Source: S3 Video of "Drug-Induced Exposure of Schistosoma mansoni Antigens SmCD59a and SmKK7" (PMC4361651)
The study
The authors grow larvae (schistosomula) of the parasitic blood fluke Schistosoma mansoni in culture with human blood cells and serum, add one of three anthelmintic drugs (praziquantel, artemether or oxamniquine) at different ages, and examine the larvae's form, motility and accessibility to antibodies.

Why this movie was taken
It is one of a set showing live larvae after each drug or after solvent alone (0.1% DMSO). Here 10 µM artemether was added at day 14 after transformation from cercariae and the larvae were analysed at day 21. It is transmitted-light microscopy in a single panel, with no fluorescent marker; colours are not a reporter. The culture contains human white cells and whole blood. In untreated larvae of this age the paper describes a gut filled with black hemozoin, the pigment from blood feeding. Frame interval and scale are not given, and there is no clock or scale bar. The file has no label; it is identified by caption and file order.

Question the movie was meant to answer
What are the shape, internal appearance and motility of larvae cultured with this drug?

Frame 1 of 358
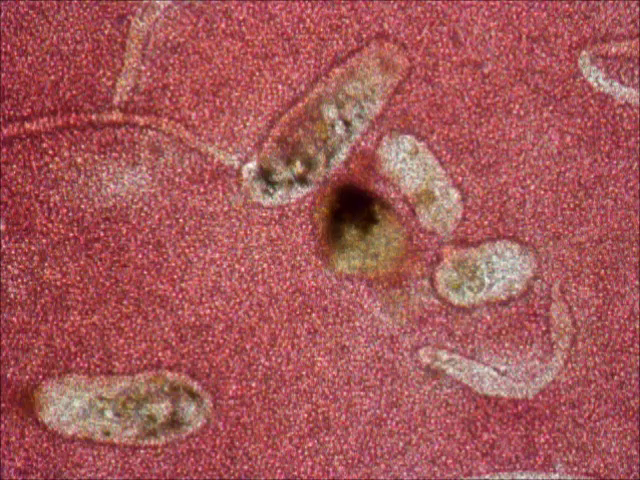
Schistosomula are young blood flukes: a syncytial tegument encloses body-wall muscle, two suckers, and a blind gut that digests ingested red cells. Haemoglobin digestion frees toxic heme, which the gut packs into black hemozoin. Muscle contraction lets the larva stretch, shorten, probe and feed. From other work, artemether is thought to be activated by heme iron into radicals that alkylate worm proteins [PMC6306701], so a blood-feeding larva may supply its own activator. These larvae met the drug at day 14 and are seen a week later, so the movie records its outcome rather than its onset, and tests who still moves.

The population is already mixed. The two largest larvae are broad, with coarse, refractile, patchy interiors and dark material in scattered clumps, probably remnants of gut pigment, rather than a continuous black gut. Two smaller larvae are stubby and pale, with only faint brownish content, suggesting little blood digestion or stunted growth. Between them sits a dense black-brown body, perhaps a collapsed larva or a pigment-laden clump. The slender, pigment-free forms resemble the lung stage, which is long, thin and clear, and which cultured larvae can fail to leave [PMC6375649]; leftover cercarial tails are less likely after three weeks. A stumpy shape could mean contraction or injury, but early liver-stage larvae are also wide and stumpy [PMC6375649], and one still frame cannot show motility or death.

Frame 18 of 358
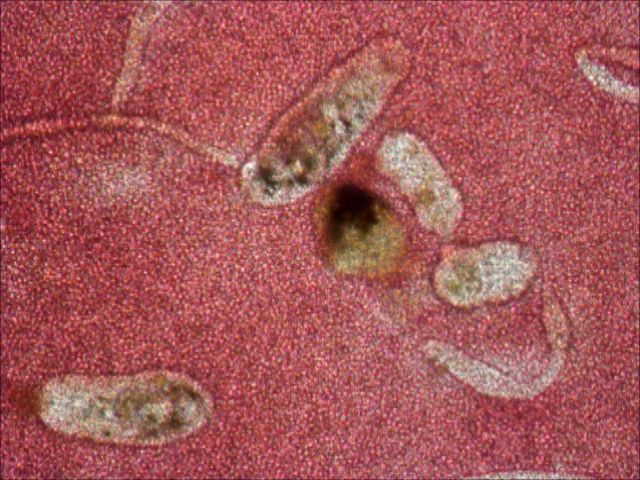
The slender curved form does most of the visible body-wall work: its two arms close slightly around a nearly fixed bend, as longitudinal muscle on the inner side would make them do. Its narrow neck and leaf-like end could belong to a cercarial tail or to the front of a thin larva, and gentle fluid movement could flex a dead tail, so this shift alone is weak evidence. The hooked form at the nearer field edge also closes a little, its upper limb swinging toward its pale limb while the medium around both stays put.

The broad larvae show almost none of this. Neither pigment-speckled body elongates, bends or probes, and the dark clumps inside stay in place, so no gut churning is evident. One end of the isolated large larva may draw in beside a brownish smear, but the shift is under one per cent of its length and cannot be trusted. The stubby larva nearest the slender form creeps and turns very slightly, and the curved border inside it blurs, which may be weak muscle tone or a passive roll; the other stubby larva holds still. Artemether injury to muscle or energy supply could explain the quiet, yet so could a resting pause, so this is not proof of death.

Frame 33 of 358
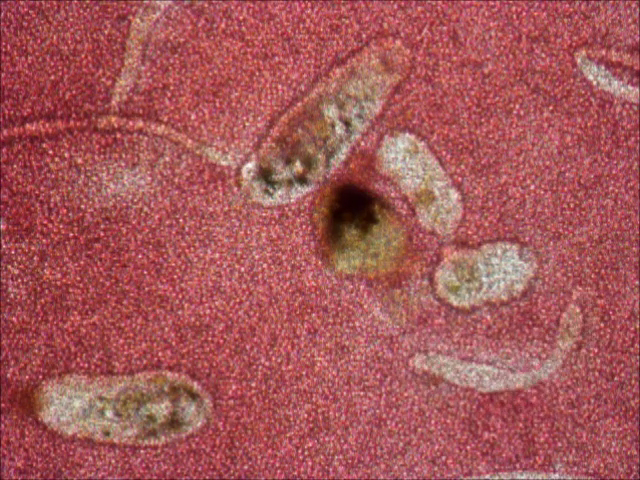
The slender curved body now opens from a tight hook into a shallow arc, reversing the closure seen before. It holds its bend at first, then unfolds as both ends swing outward; the biggest step falls on one video refresh after a run of repeated frames, so the true speed is unknown. Closing and then opening fits alternating contraction and relaxation of longitudinal muscle on opposite sides of the body. Drifting fluid is a weak explanation, since the medium and the pale larvae do not shift with it. This is probably a thin, living larva with little or no gut pigment, although elastic recoil or rotation of a tail is still possible.

The long, thin form whose pale tip touches the upper pigment-speckled larva moves independently: its tip draws back a short way along its own line, most simply by longitudinal shortening.

The broad, pigment-speckled larvae keep their outlines and internal clumps essentially unchanged, apart from a shift at the isolated larva's smear end too small to count. The stubby larva nearest the slender body goes on creeping slowly. If the slender bodies are larvae, movement persists in forms showing little sign of blood digestion, but so few individuals cannot link feeding to drug injury.

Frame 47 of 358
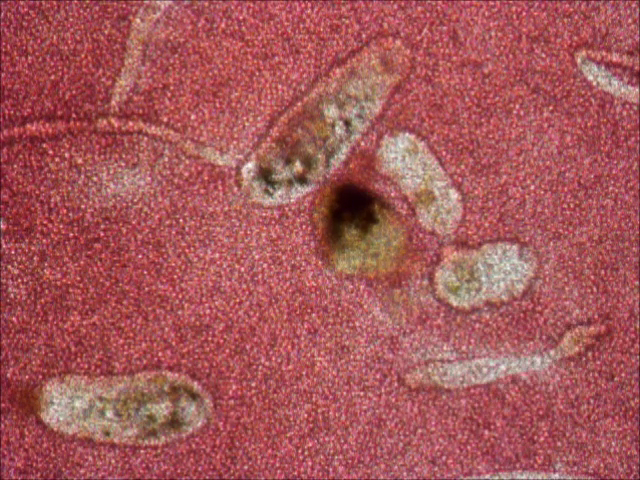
The slender body keeps unbending, from a shallow arc to an almost straight form, probably as longitudinal muscle on the inner side of the bend relaxes or its antagonist on the outer side shortens. Opening is slow at first, makes its largest step midway, then continues gently. The body's length along its axis falls only slightly, by less than a tenth, so this is straightening rather than the stretching that circular muscle would drive. Late in the interval, the swollen end beyond the narrow neck draws out to a sharper tip, which could be an anterior end probing, or just a tilt into focus.

The long, thin form also continues to withdraw its tip from the upper pigment-speckled larva, slowly and on its own line. Independent movement in two thin bodies favours living larvae over drift. One-way unbending could still be a tail recoiling, and renewed bending would be stronger evidence.

The broad larvae keep their outlines and pigment clumps. The stubby larva by the slender body creeps slightly, while the other stays quiet, extending their quiescence without proving death.

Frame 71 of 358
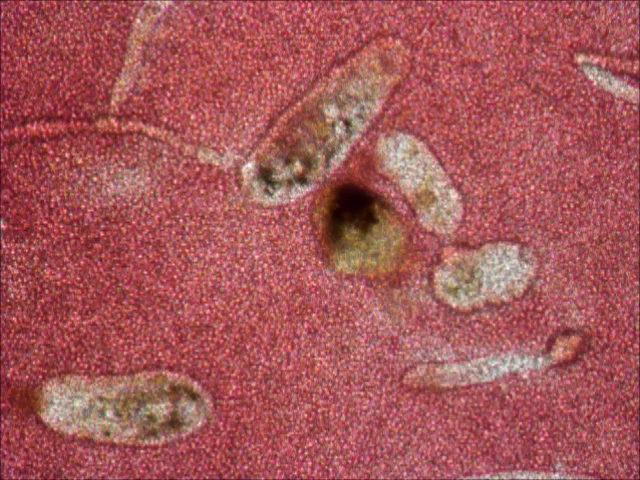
The slender body is now working only one end: the swelling beyond its neck pulls back from a pointed, drawn-out tip to a short, blunt knob, while the trunk and far end hardly move. The change is slight at first, then clear through the second half of the interval, and leaves the body visibly shorter. Local shortening fits longitudinal muscle contracting at that end, reversing the earlier drawing-out, as in a probe-and-retract cycle. A dark rim grows around the knob, so part of the apparent shortening may be the end lifting or tilting out of focus, but that too would require bending at the neck. Simple recoil of a dead tail explains this localised reversal poorly, so a living larva becomes more likely, with the knob probably its anterior end. Its trunk still shows no black gut.

The long, thin form withdraws further, and a faint pale patch opens between its tip and the upper pigment-speckled larva. The patch lies where the tip had been, so it is probably culture floor swept clear of red cells. The form at the nearer field edge also closes, its upper limb coming to lie along the pale one.

The pigment-speckled larvae stay quiescent, with shape and gut clumps unchanged, and only slow creep shows in the stubby larva beside the slender body. Motility remains uneven across the culture.

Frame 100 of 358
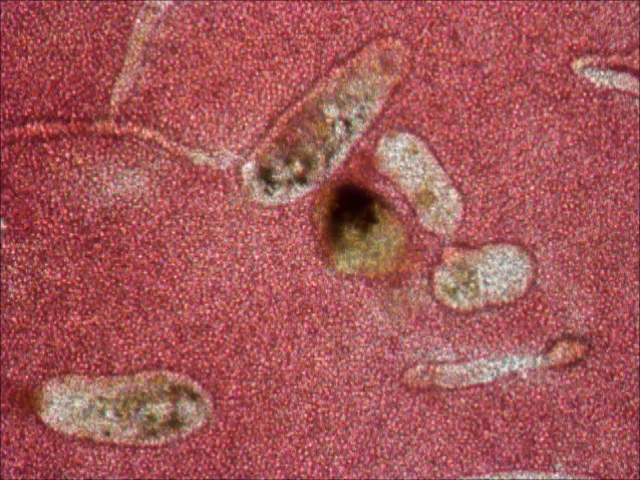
Body-wall muscle is now visibly at work in more than one animal. The slender body pushes its knob out again, from a short, blunt bulb to a longer, tapered end, while its trunk barely moves. Extending, retracting and extending once more at the same end fits circular muscle squeezing against longitudinal muscle, and makes a recoiling dead tail harder to defend, though tilt still contributes.

The long, thin form keeps drawing its pale tip away from the upper pigment-speckled larva, and the cleared patch it leaves behind grows. The slender form at the nearer field edge stays almost unchanged for most of the interval. It then swings to a flatter angle near the end as its tip becomes blunt and slightly hooked, probably a local muscle bend.

The stubby larva nearest the slender body also reshapes while it creeps: its pale half becomes rounder and smoother, and the border with its brownish half sharpens. Weak tone or slow contraction may persist there, although rolling, swelling or a focus shift could look similar. The pigment-speckled larvae remain quiescent, with gut clumps fixed, so motility appears mainly in the pigment-poor forms.

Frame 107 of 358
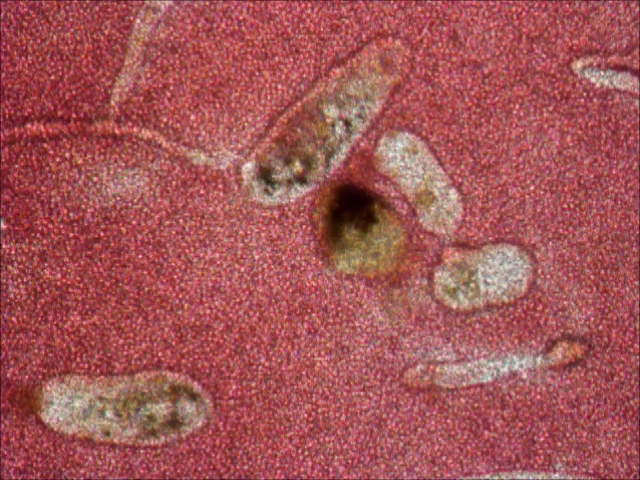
The larvae are in a pause: no body-wall movement rises above the noise in this short interval. The slender body holds its knob extended and its trunk nearly straight, and the form at the field edge keeps its blunt, slightly hooked tip, so the earlier movements came in bouts separated by rest. Held postures could reflect muscle tone or simply relaxed muscle with no restoring force, and stillness this brief cannot separate a resting worm from an injured one.

The stubby larva also keeps its rounded pale half and sharp internal border. Because that shape does not cycle back, the frames do not yet distinguish slow contraction from lasting swelling or a focus change, and my suggestion of muscle activity there remains weak.

The pigment-speckled larvae still show no gut churning, since their dark clumps stay in place.

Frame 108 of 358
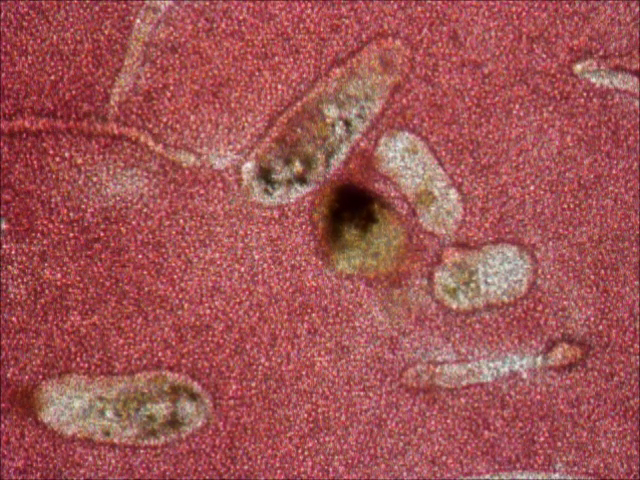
The long, thin form beside the upper pigment-speckled larva steps back again, continuing a withdrawal that has been under way for most of the movie and is most simply longitudinal muscle shortening a very extended body. In this single step its pale tip moves away from the pale patch near the larva's end, opening a distinct gap, while the bend behind the tip shifts the same way and the stretch nearer the field edge straightens and swings slightly. The patch stays where the tip formerly lay, as expected of floor cleared of red cells rather than of anything the worm carries. The upper larva and the oblique strand barely move, so fluid drift is a poor explanation, and the strand and the thin form are probably separate bodies lying across each other. One step cannot exclude a tugged tail, and the far end is out of view, so shortening cannot be told from sliding.

The step coincides with a refresh of the whole image, so its suddenness is not a speed. The slender body's knob pulls in at most marginally. The pigment-speckled and stubby larvae remain still, including the one whose end the thin form is leaving.

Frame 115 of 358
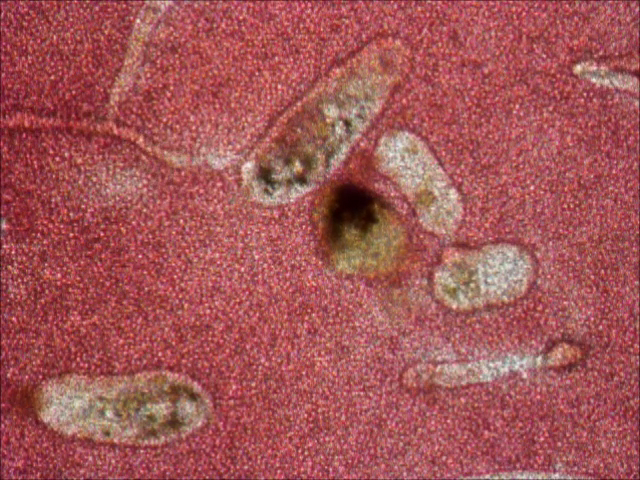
The long, thin form beside the upper pigment-speckled larva continues to withdraw. It holds still through a run of repeated video frames, then its tip retreats in one step, and the gap is filled by a second faint pale area next to the first. That area lies where the tip rested a moment ago, so the bridge toward the larva is probably a lengthening track cleared of red cells, not a forward reach. The bend behind the tip shifts back in the same direction as the tip, as it should if the whole front is shortening or sliding backward.

Longitudinal muscle contraction explains this best. A pull from beyond the field edge would also retract the tip, and the far end remains out of view. So far the movement is one-way, so it does not yet separate a working worm from a tail being drawn along as well as a reversal would.

The slender body holds its posture, and the pigment-speckled and stubby larvae stay quiescent, with gut clumps fixed.

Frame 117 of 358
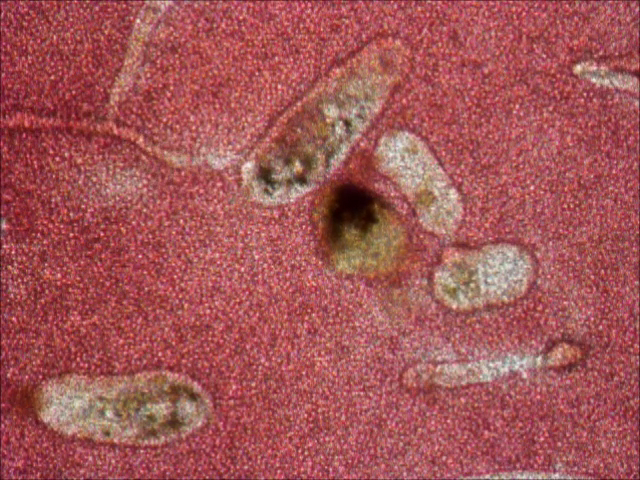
No larva changes posture here, but these frames are almost copies of one another, so the stillness belongs to the video rather than to the animals. The long, thin form's tip stays where its last step back left it, short of the pale cleared track, and the slender body keeps its knob extended. Neither can be read as sustained muscle tone or as relaxation.

The pigment-speckled larvae show no shift of their dark gut clumps, and the stubby pair keep their outlines, for the same reason. The interval adds nothing to the evidence for or against drug-induced paralysis.

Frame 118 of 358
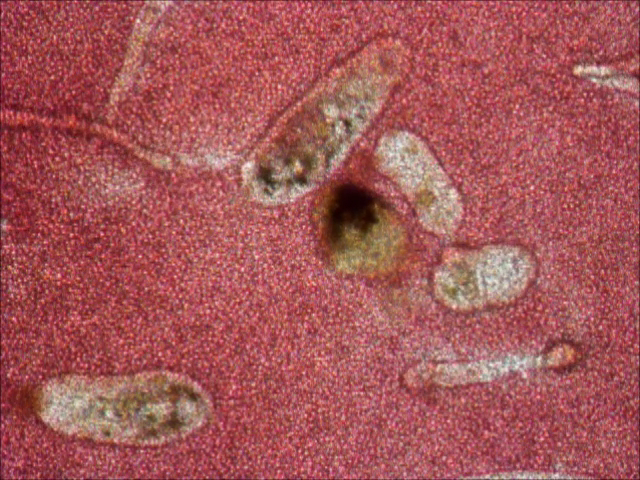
The long, thin form beside the upper pigment-speckled larva pulls back further, in a single step, as longitudinal muscle probably shortens its front. Its tip becomes a distinct blunt end, clear of the pale track ahead of it. The bend behind it eases into a smoother slope, and the stretch toward the field edge shifts the opposite way. The oblique strand stays put as a gap opens beside it, which supports two separate bodies.

The pale track stays behind when the tip leaves, and it now marks more of the path the tip has travelled. This is one continuing retraction, not a new probe, so tugging from beyond the field edge remains possible. The step follows repeated frames, so slower motion may be compressed into it.

The form at the opposite field edge also changes in this step, its hooked front flattening into a narrow bright bar. The slender body's knob may round up slightly, within focus uncertainty. The pigment-speckled larvae keep their outlines and gut clumps, so visible movement still belongs to the thin forms.

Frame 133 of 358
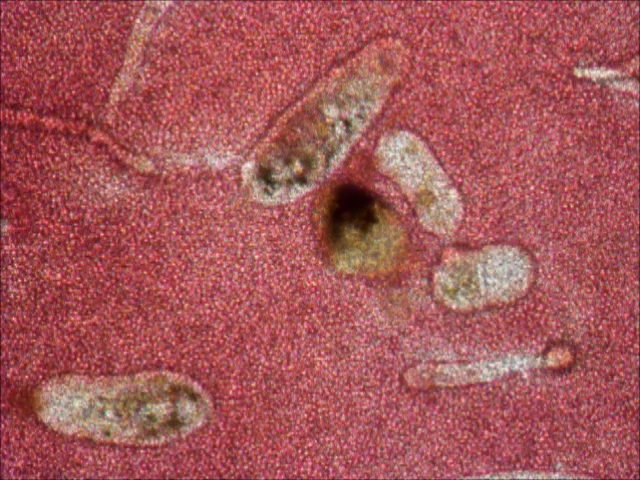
The long, thin form keeps pulling back from the upper pigment-speckled larva, now over many frames rather than one jump, so the earlier single steps probably reflected video refresh. Its blunt tip retreats steadily, while the curve behind it tightens into a distinct kink near the oblique strand. Longitudinal muscle shortening the front, more strongly on one side, could both retract and bend it. A passive pull from beyond the field edge should straighten the body rather than kink it, which favours active contraction, although a slack tail being pushed or buckling remains possible. The pale track now runs from the larva's end almost to the retreating tip, so it is probably the path the worm has cleared through the red cells.

The form at the opposite field edge draws its lower, paler limb back toward the edge while its narrow front stays in place, so it is active too.

The slender body's knob also shortens, from an oblique oval to a rounder bulb, probably another local retraction, with some focus change. The pigment-speckled larvae hold their outlines and gut clumps, so their quiescence contrasts with all three thin forms, without showing whether artemether caused it.

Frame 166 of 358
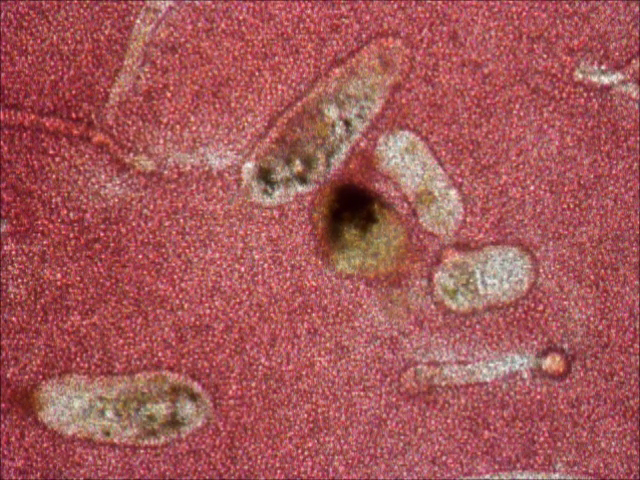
The slender body is drawing its knob in further, probably through longitudinal muscle shortening at that end while the trunk keeps its line. The retraction is slow and continuous: an already short bulb becomes a compact, nearly round ball closer to the neck. The animal is by now about a quarter shorter than at the start of the movie. This extends the sequence of extending and retracting at one end, which favours a living, thin larva over a recoiling tail. A knob lifting or tilting toward the viewer would also look round and dark-rimmed, and the opposite end grows fainter, so some of the shortening may be a change of angle or focus.

The long, thin form reaches its furthest retraction early, holds it, and begins to ease forward only at the end as its kink loosens. The form at the opposite field edge keeps changing: its lower limb withdraws further and its narrow front broadens into a blunt, layered end, probably by local shortening.

The pigment-speckled and stubby larvae show no clear body-wall movement or displacement of gut contents, prolonging their quiescence without distinguishing paralysis from death.

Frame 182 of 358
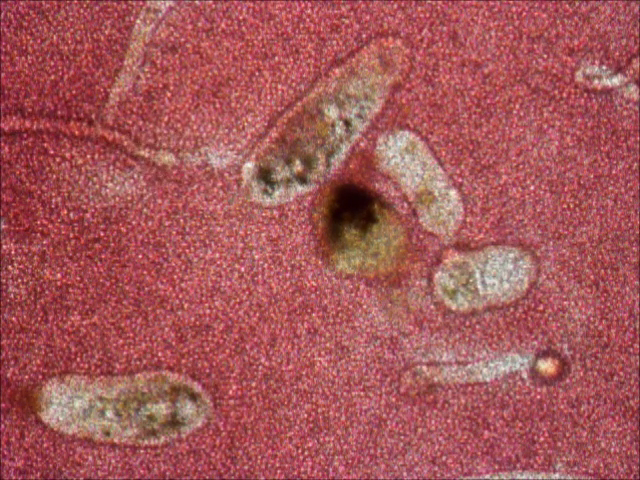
The long, thin form reverses its long pull-back and reaches toward the upper pigment-speckled larva. Its tip advances steadily, along the pale track it had left, as the kink behind it relaxes into a smooth curve and the tip narrows. Relaxing longitudinal muscle on the inner side of the kink would straighten the front and carry the tip forward, and circular squeezing could add length. Because the bend unfolds, little true stretching is needed. This is the form's first clear reversal, and return from a slow, sustained retraction strengthens the case for a living, probing worm, although a tail moved from beyond the field edge is not excluded.

The form at the opposite field edge also rounds its tip into a blunt bulb around mid-interval, probably a local contraction or bend. The slender body's knob stays retracted; its shrinking bright centre and thicker dark rim suggest tilt or defocus more than further shortening.

The pigment-speckled and stubby larvae remain still, with gut clumps fixed, so the visible activity here is in the thin forms.

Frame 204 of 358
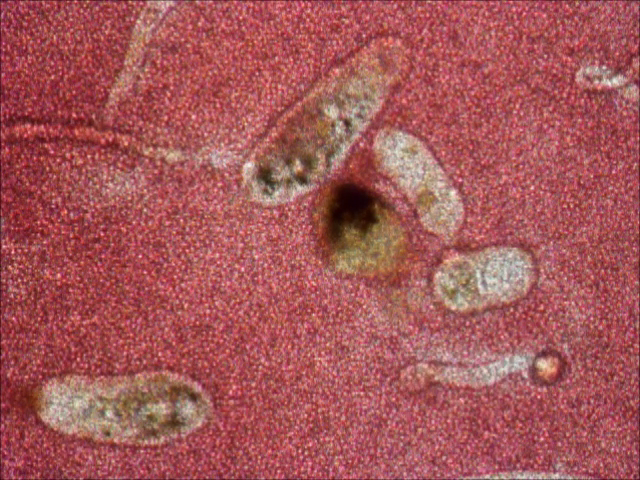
The slender body begins to bend along its trunk: late in the interval the trunk sags into a shallow S and the end opposite the knob rounds up. Longitudinal muscle working along one side would explain this, although that end also comes into focus. The knob remains retracted.

The long, thin form completes most of its slow advance, then settles well short of the upper pigment-speckled larva, its remaining bend flattening as the stretch near the field edge comes to rest. Unbending still supplies most of the advance, and it does not regain its starting position.

The pale stubby larva beside the dark body makes a very small change: midway through, its free end becomes slightly rounder and narrower and leans toward the upper pigment-speckled larva, by about one per cent of its length, while its other end and brownish spot stay put. One-sided longitudinal contraction would do this, and the lean is kept, but it arrives in a single video refresh and a slight tilt would look the same. It hints that weak muscle function survives there.

The pigment-speckled larvae stay still, with gut clumps fixed.

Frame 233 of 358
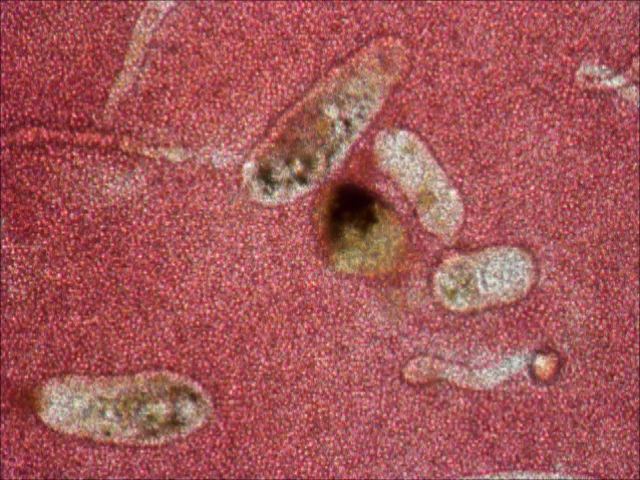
The slender body is now bending along its trunk, probably as longitudinal muscle shortens on one side of each curve. Its shallow sag deepens gradually into a wave, while the end opposite the knob fills out from a faint taper into a rounded, clearly bounded bulb. Muscle could be squeezing fluid and soft tissue into that end, although tilting into focus accounts for some of its sharper outline. The knob stays retracted but goes from round to slightly oblique late on, so both ends and the trunk change shape together. A bend that builds slowly with no matching shift in its neighbours is hard to explain by drift or by a tail's recoil, which would straighten it.

The form at the opposite field edge keeps its blunt, looped front with no convincing change. The long, thin form settles only slightly, near the end of its reach.

The pigment-speckled larvae stay still with gut clumps fixed, and the stubby pair show no convincing new contraction. The last frames repeat one another, so the final stillness is not informative.

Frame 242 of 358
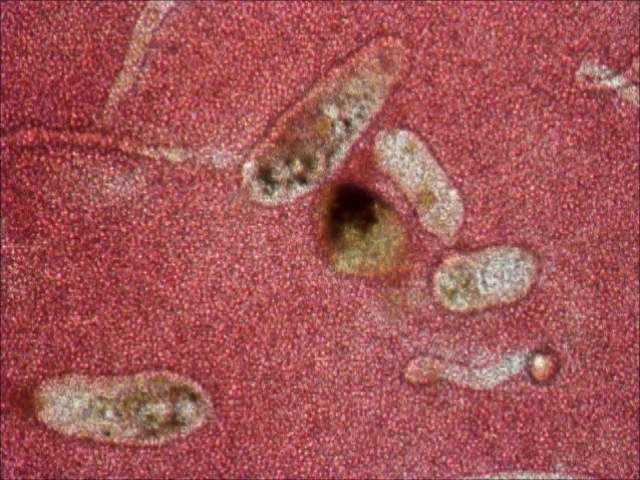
The slender body makes only a small adjustment, probably shortening slightly along its trunk as longitudinal muscle tightens. Its two ends come marginally closer together, while the knob gradually changes from an oblique oval to a more upright, compact ball. The S-shaped wave in the trunk is kept, so the earlier bend is being held rather than undone. That could mean sustained muscle tone, but a relaxed body lying on the culture floor would keep the same shape, and a slight roll or tilt of the knob could account for much of its change.

The long, thin form rests at the end of its reach, and the form at the opposite field edge keeps its blunt, looped front, so both are between bouts. The pigment-speckled larvae keep their gut clumps in place. Any extension of the isolated larva's end beside the smear is too small to count as movement, and the stubby pair show no clear contraction. This brief hold adds little about drug injury.

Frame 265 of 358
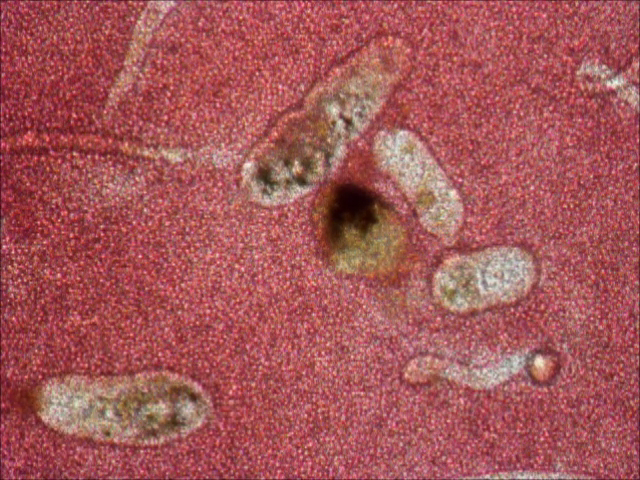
The upper pigment-speckled larva is now contracting: a waist forms partway along its body, most simply because circular muscle tightens there. Its smooth flank begins to indent early in the interval, the notch is clear by the middle, and it is held in the same place to the end. The opposite flank draws in at nearly the same level, by a little over half as much, so the body narrows there by roughly a sixth. Both walls moving inward together fits a circular squeeze better than one-sided longitudinal creasing. The refractile and dark contents near the waist shift only slightly, those beyond it moving away and those at the darkest end staying almost in place, as expected if the squeeze displaces soft tissue locally without emptying the gut. A collapsing wall could also indent, and relaxation or travel of the waist would argue against that.

Activity is therefore not restricted to pigment-poor forms: this larva was resting or weakened, not fully paralysed, a week after artemether. The isolated larva remains still. The slender body keeps its wave and knob, with only a slight narrowing of its opposite end, and the long, thin form holds its reach.

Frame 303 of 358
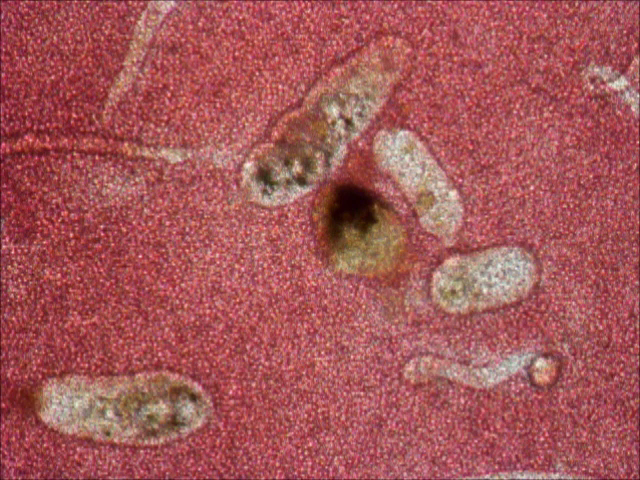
The stubby larva nearest the slender body is changing internally, probably as a local constriction relaxes or the body rolls. The sharp border between its pale and brownish halves persists at first, then fades late in the interval, while the slight shoulder on its upper flank smooths and the pale region spreads toward a more compact brownish patch. Its overall length hardly changes. Loss of a border that had sharpened earlier favours a reversible fold or slow muscle contraction over permanent swelling, but this larva has also crept and turned slowly throughout, so rolling stays a strong alternative.

The slender body's wave tightens gradually into an angular bend, fitting one-sided longitudinal contraction. Its end opposite the knob narrows, reversing the earlier filling, while the knob stays retracted. The form at the nearer field edge draws its front back toward the edge.

The upper pigment-speckled larva keeps its waist in the same place, slightly shallower than before. A second, smaller indentation appears late in the interval nearer its darkest end, so muscle may now be tightening at two levels; the first notch does not travel. The isolated larva and its gut clumps remain still.

